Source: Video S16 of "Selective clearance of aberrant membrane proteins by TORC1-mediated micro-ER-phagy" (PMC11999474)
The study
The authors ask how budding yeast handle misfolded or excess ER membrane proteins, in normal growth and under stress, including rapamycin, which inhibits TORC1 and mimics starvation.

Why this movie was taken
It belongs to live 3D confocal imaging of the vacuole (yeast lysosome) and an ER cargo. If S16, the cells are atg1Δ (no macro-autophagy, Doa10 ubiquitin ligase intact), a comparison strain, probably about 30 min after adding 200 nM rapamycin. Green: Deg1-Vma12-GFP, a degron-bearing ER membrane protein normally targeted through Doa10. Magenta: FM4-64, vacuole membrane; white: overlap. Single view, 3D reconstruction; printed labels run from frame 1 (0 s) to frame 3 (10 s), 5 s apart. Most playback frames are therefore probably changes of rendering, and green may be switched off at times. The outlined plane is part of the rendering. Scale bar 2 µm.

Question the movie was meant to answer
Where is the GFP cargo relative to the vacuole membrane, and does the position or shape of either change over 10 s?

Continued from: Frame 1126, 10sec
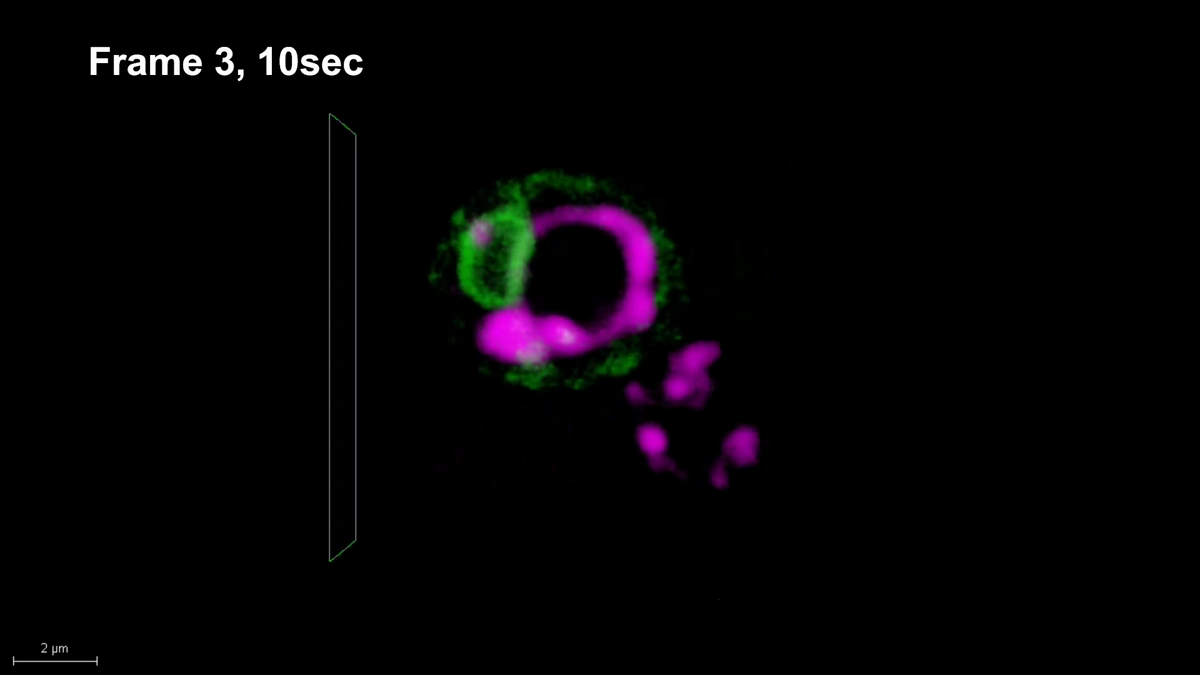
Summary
This yeast cell keeps most Deg1-Vma12-GFP in its nuclear and cortical ER. Doa10 normally sends such proteins to the proteasome, while micro-ER-phagy lets the vacuole membrane engulf ER directly. In other work this cargo accumulated in doa10Δ cells but not in single mutants of several autophagy genes [PMC7744050], so bright ER is unexpected for an atg1Δ cell with Doa10 intact. The strain remains uncertain.

At 0 s, a large FM4-64-lined vacuole lies against the nucleus, and one compact cargo spot sits where the vacuole ring meets an FM4-64-rich lobe. At 5 s and 10 s the spot is still there, inside the lobe's smaller bulge in projection. It disappears when GFP is cut away, is hidden edge-on, and is much fainter from the opposite face, so it lies toward one side of the lobe. The opened lumen never shows visible GFP, and neither engulfment nor release is seen.

From matched viewpoints, ER GFP falls by about 40% by 5 s and further by 10 s, in nuclear and cortical ER, while FM4-64 stays nearly constant. Cargo delivered to the vacuole should leave GFP there, since GFP resists vacuolar proteases [PMC7542719], but none appears. Bleaching is therefore the likeliest cause.

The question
The movie answers partly. Most cargo lies outside the vacuole, in ER that closely borders it at the nucleus and cortex. One spot, about 0.25 µm wide, associates with the vacuole's edge and moves only about 0.1 µm in 10 s. Much of the broader edge-on overlap is alignment in depth.

The large vacuole ring keeps its overall shape, but the lobe gains a waist by 5 s that deepens by 10 s. A micro-ER-phagy pocket and ER gripped by a fold both remain possible. Published capture events in doa10Δ atg1Δ cells averaged about 7–13 s and 0.82 µm [PMC12365329], so this recording is about one event long, and no capture is completed in it.

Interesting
1. The lobe changes from one tapering mass to a round body plus a cargo-bearing bulge. Another recording in the same paper appears to show the same cell for longer. There the two parts separate beside the spot and later rejoin, while the spot slides along the vacuole's edge and the lumen stays dark. Real remodelling is therefore fairly likely, but successful capture of this spot is not supported. If the strain lacks Vps27, the lobe could instead be a class E compartment, which lies beside the vacuole in such mutants [PMC7542719]. An endosome marker and a vacuole-only marker such as Vph1 imaged in an ESCRT-intact strain could separate these.

2. The adjoining compartment has scattered FM4-64 bodies that look rearranged by 10 s, and very little cargo, only a faint ring that fades by 5 s. If it is a bud, the mother may retain this protein; in other work, an ER diffusion barrier at the bud neck keeps misfolded ER proteins in the mother [PMC4009826]. Low cargo is clear, retention is a guess. A bud-neck marker, a stable ER marker and photobleaching could test it.

3. On the nucleus's far side, a chain of small FM4-64 bodies linked to the vacuole ring at 0 s becomes one rounded body by 5 s, and is separated from the ring by a dark gap by 10 s in the same view. It may be a vacuolar extension pinching off or an endosome moving away. The change is moderately certain, the identity is not. Vps8 and Vph1 markers could distinguish them.

